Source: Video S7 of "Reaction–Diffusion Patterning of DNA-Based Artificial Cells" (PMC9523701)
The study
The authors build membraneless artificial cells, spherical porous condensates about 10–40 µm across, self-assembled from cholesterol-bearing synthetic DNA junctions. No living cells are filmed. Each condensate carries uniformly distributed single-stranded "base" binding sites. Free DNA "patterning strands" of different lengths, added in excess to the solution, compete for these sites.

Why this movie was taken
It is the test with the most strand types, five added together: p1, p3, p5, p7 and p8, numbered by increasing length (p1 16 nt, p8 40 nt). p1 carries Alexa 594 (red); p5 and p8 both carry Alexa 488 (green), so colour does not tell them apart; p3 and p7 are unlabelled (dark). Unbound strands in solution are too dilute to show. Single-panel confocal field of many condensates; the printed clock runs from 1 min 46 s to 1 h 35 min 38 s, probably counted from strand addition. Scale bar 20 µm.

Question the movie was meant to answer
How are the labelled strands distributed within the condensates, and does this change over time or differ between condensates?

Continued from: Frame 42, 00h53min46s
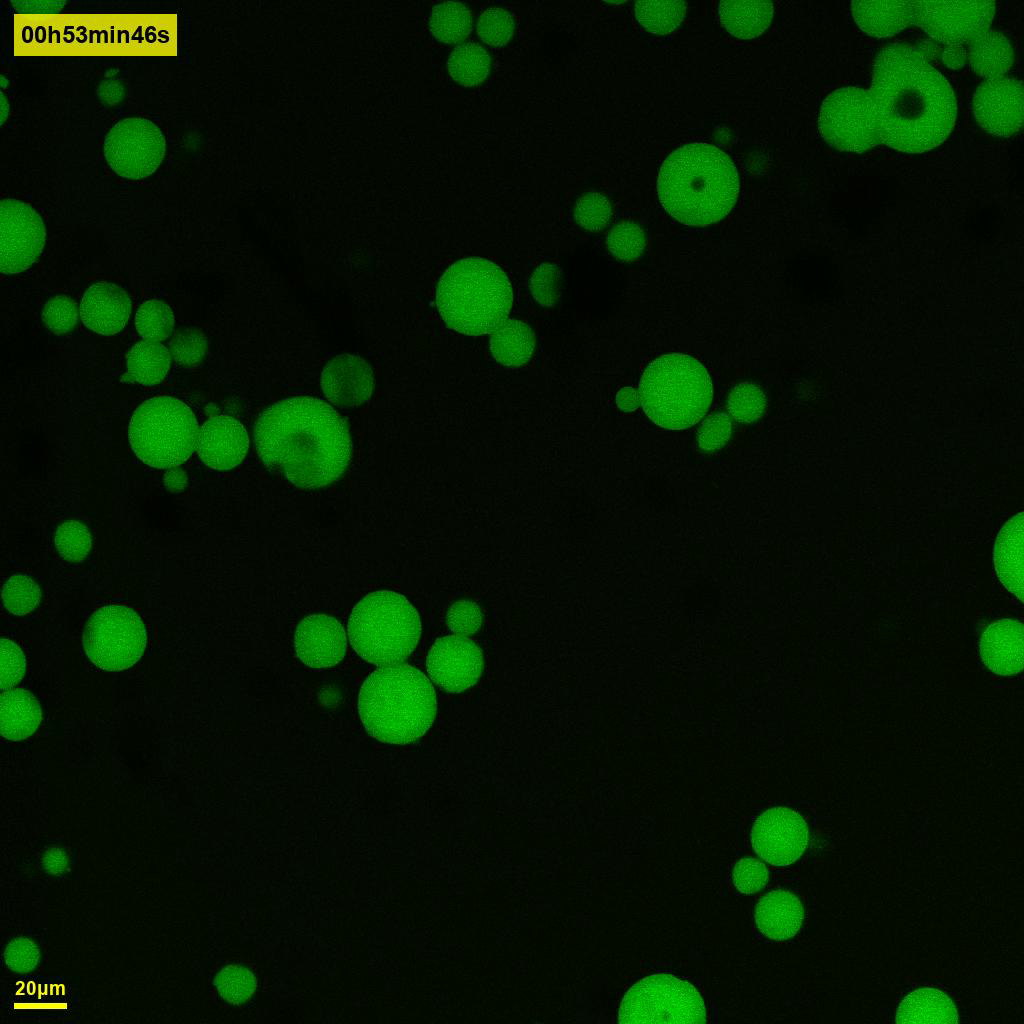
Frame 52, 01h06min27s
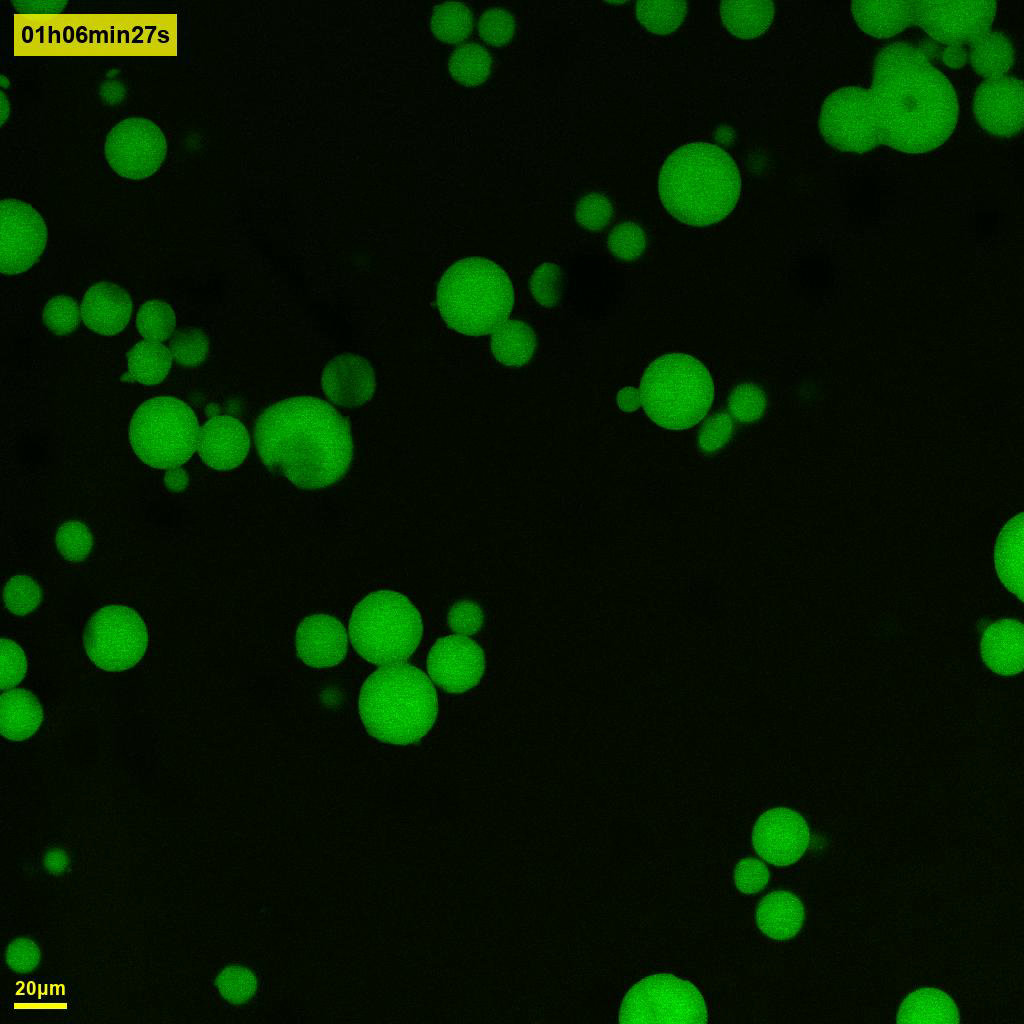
The condensates have almost completed the last exchange: p8 now presumably occupies nearly every accessible base site, and p7 has been pushed out of all but the slowest core. In the large isolated condensate, the roughly 6 µm dark core is only a faint dot by about 57.5 min and gone by 1 h. Its front therefore covered the last few micrometres at about 0.5 µm per minute, roughly twice its speed when the core was wide, as expected if converging shells hold fewer sites.

The fused body's larger lobe is now the last with a clear front. Its core narrows from about 12 to 5 µm across, near 0.3 µm per minute, and becomes fainter, repeating the isolated condensate's course with a delay of roughly 13 min.

The notched condensate loses its distinct dark centre but keeps a dim sector beside the notch. While the centre fills, that sector stays at about three-quarters of the brightness of the rest, so it looks less like late exchange than like a region with fewer accessible sites, or one shaded by the uneven surface. Filled condensates stay uniform, again consistent with p8 as the end state.

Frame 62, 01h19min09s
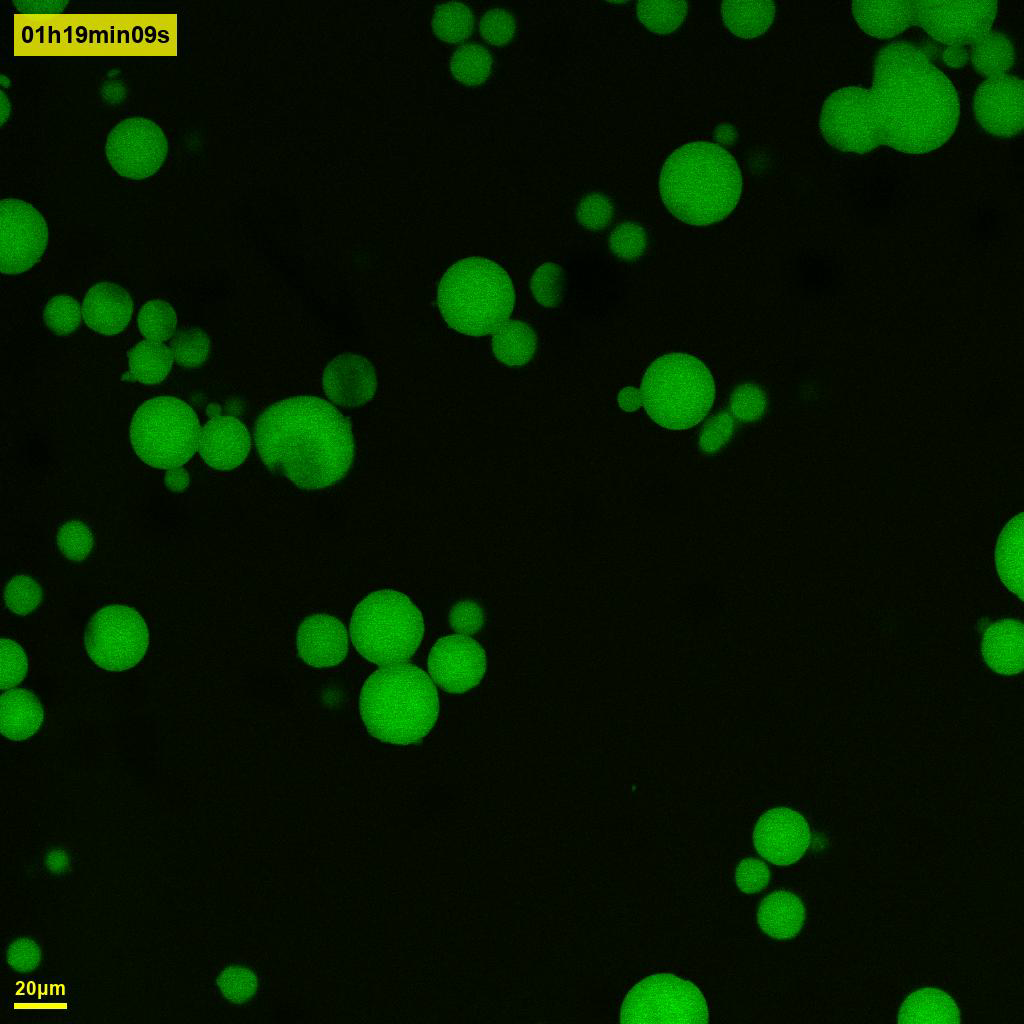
The condensates complete the last visible exchange: p8 presumably takes the centre of the fused body's larger lobe, the slowest to fill, and displaces the last concentrated p7 there. Its faint core, about 5 µm across, is gone by roughly 1 h 9–10 min. The front therefore covered the final 2.5 µm faster than its earlier 0.3 µm per minute, repeating the late acceleration seen in the isolated condensate, although blur may again hide the last remnant.

After that, the condensates hardly change. Those already uniform stay so at nearly constant size, as expected if p8 has no stronger competitor and the network remains intact. Even label does not exclude a small, evenly mixed fraction of p5 or p7.

The notched condensate's dim sector stays at about three-quarters of the brightness of the rest, without an advancing front. This favours a region with fewer accessible sites, or shading, over late exchange, though a very slow residual exchange remains possible.

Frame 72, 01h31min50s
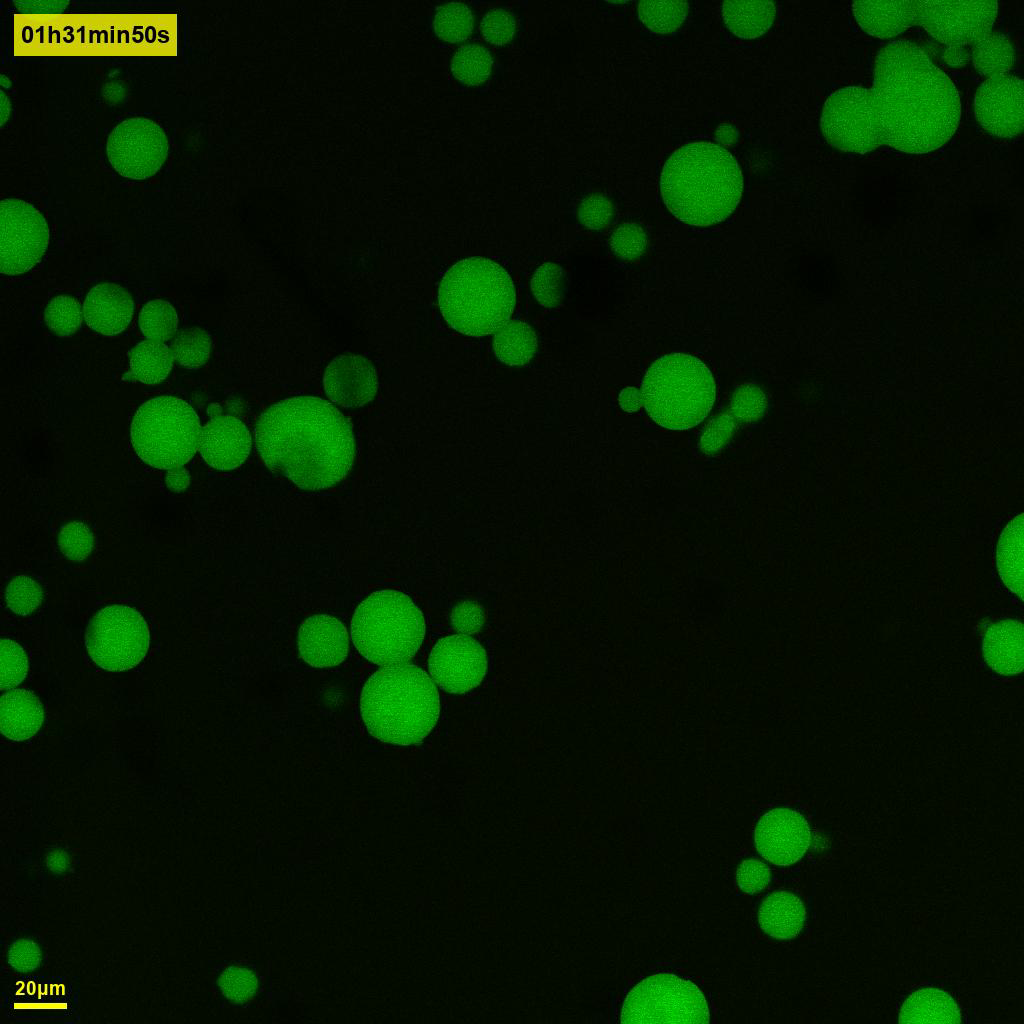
The condensates have reached a plateau: over nearly 13 minutes, no label front moves, no new layer forms, and the large condensates hold their size. This fits p8, presumably the strongest binder, holding nearly all accessible sites. Individual strands may still unbind and rebind, but such turnover would be invisible once the distribution is even.

The notched condensate's dim sector keeps its shape and contrast. A front at the earlier 0.3 µm per minute would have moved almost 4 µm, so ordinary p8 invasion is not continuing there; fewer accessible sites or shading remain plausible. The half-labelled body is probably no test of site density: its dark side adjoins an unusually dark patch of background, so something out of focus may be shading it.

Overall, the condensates differed mainly in timing: larger bodies passed through the layered states later, but almost all converged on the same uniform label. The layers were therefore transient, sustained by strand transport and exchange.

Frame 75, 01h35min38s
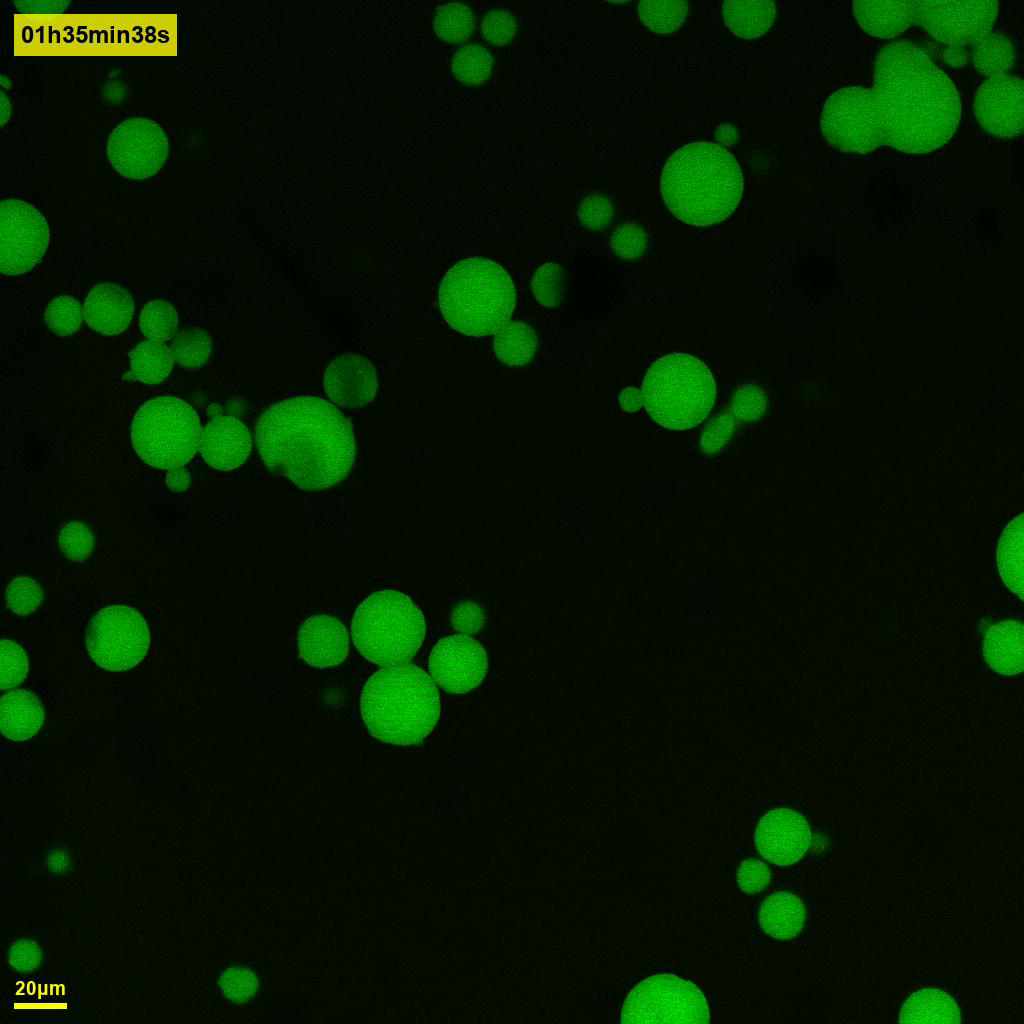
The condensates stay at their plateau: no front moves, no layer forms or reopens, and outer sizes hold. On its own this interval is a weak test, since a front at the earlier 0.3 µm per minute would advance only about 1 µm, but it extends more than 20 minutes of near-constant label. The notched condensate's dim sector also persists, so it still looks like a region with fewer accessible sites or shading rather than unfinished exchange.

The movie ends with almost every condensate evenly labelled, presumably by p8, the longest strand. The shared dye cannot prove this, but interiors lost p5-like label and then refilled from the surface, which fits p8 replacing p7. Base sites thus passed to successively longer strands; p3's turn showed only as a brief, shallow unlabelled gap between p1 and p5. Layers lasted only while slower, stronger binders were still arriving, so condensates differed mainly in timing. Size set most of it, since the last exchange took roughly as long as the square of the radius; shape and probably local supply set the rest.

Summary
The condensates are porous DNA networks whose fixed base sites are contested by strands diffusing in from the surface. Short strands arrive first, and longer ones, presumably binding more stably, displace them.

By 1 min 46 s, large condensates carried a p1 ring inside a p5/p8 shell, around a core that was mostly free base. p1 then filled that core, was pushed inward and left. Most condensates had lost it by 8 min, and the largest and notched bodies by 12 min. A shallow unlabelled gap, probably p3, separated p1 from p5 as p1 withdrew. By 12 min, large condensates showed a rim, dark ring and inner core, probably p8, p7 and p5.

The p5-like core shrank, then dimmed, and cleared by about 28 min. The rim label then advanced inward, presumably p8 replacing p7, and closed most large cores between 44 and 53 min. It closed the isolated large condensate by 1 h and the fused body's larger lobe by about 1 h 10 min. Nearly all condensates then stayed evenly labelled to 1 h 35 min 38 s.

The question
Partly answered. The labelled strands form transient concentric layers. p1 lies inside the p5/p8 shell (1 min 46 s) and is gone by 11 min 55 s, when two p5/p8-labelled zones flank a dark ring. One thick shell surrounds a dark core in the larger bodies at 41 min, and label is nearly uniform at 1 h 06 min and 1 h 35 min. Condensates differ mainly in timing: larger ones lag, with modest differences between similar-sized ones. The notched condensate keeps a dim sector.

p1's fate is clear, and bleaching is not the cause: in the study's p1-only movie the label fills condensates and stays for 32 min. The p8–p7–p5 order and the p8 end state are inferred, because p5 and p8 share a dye and p7 is unlabelled. p3 is inferred only from missing label.

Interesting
1. The last front speeds up as it converges, from about 0.2 to 0.5 µm per minute, and filling time scales with roughly the square of the radius (15 condensates, about 12–58 min). In seven large ones, a shrinking-core law, with supply limited by diffusion through the filled shell, fits clearly better than constant speed. I am fairly sure of the pattern, less of the cause: p8 alone, filling free base in a companion movie, seems to depend less steeply on size. A separate dye on p7, z-stacks and a reaction–diffusion model would test it.

2. p3 may be visible by its absence. At about 5.5–7 min, p1 and p5 labels together fall to about 70–80% of full occupancy where they meet, against about 95% in the p1+p8 movie, and at 8 min several centres have lost p1 but hold only half the p5-like label. I am moderately sure that an unlabelled strand sits there; a dye on p3 would decide.

3. Similar-sized neighbours run at different stages, up to several minutes apart at the last closure. p1 cores shifted 1–1.4 µm toward contacts between large neighbours suggest that touching bodies screen each other's supply, but site density could also vary. Controlled flow, with site density measured for each condensate, would separate them.

4. Large condensates end roughly 3–5% wider than at about 10 min, while the smallest narrow by 7–12%. That size order suggests focal drift. Swelling by long strands is not excluded, since large condensates also widen in the p8-only movie but not with p1 alone. Volumes from z-stacks after loading single strands would decide.

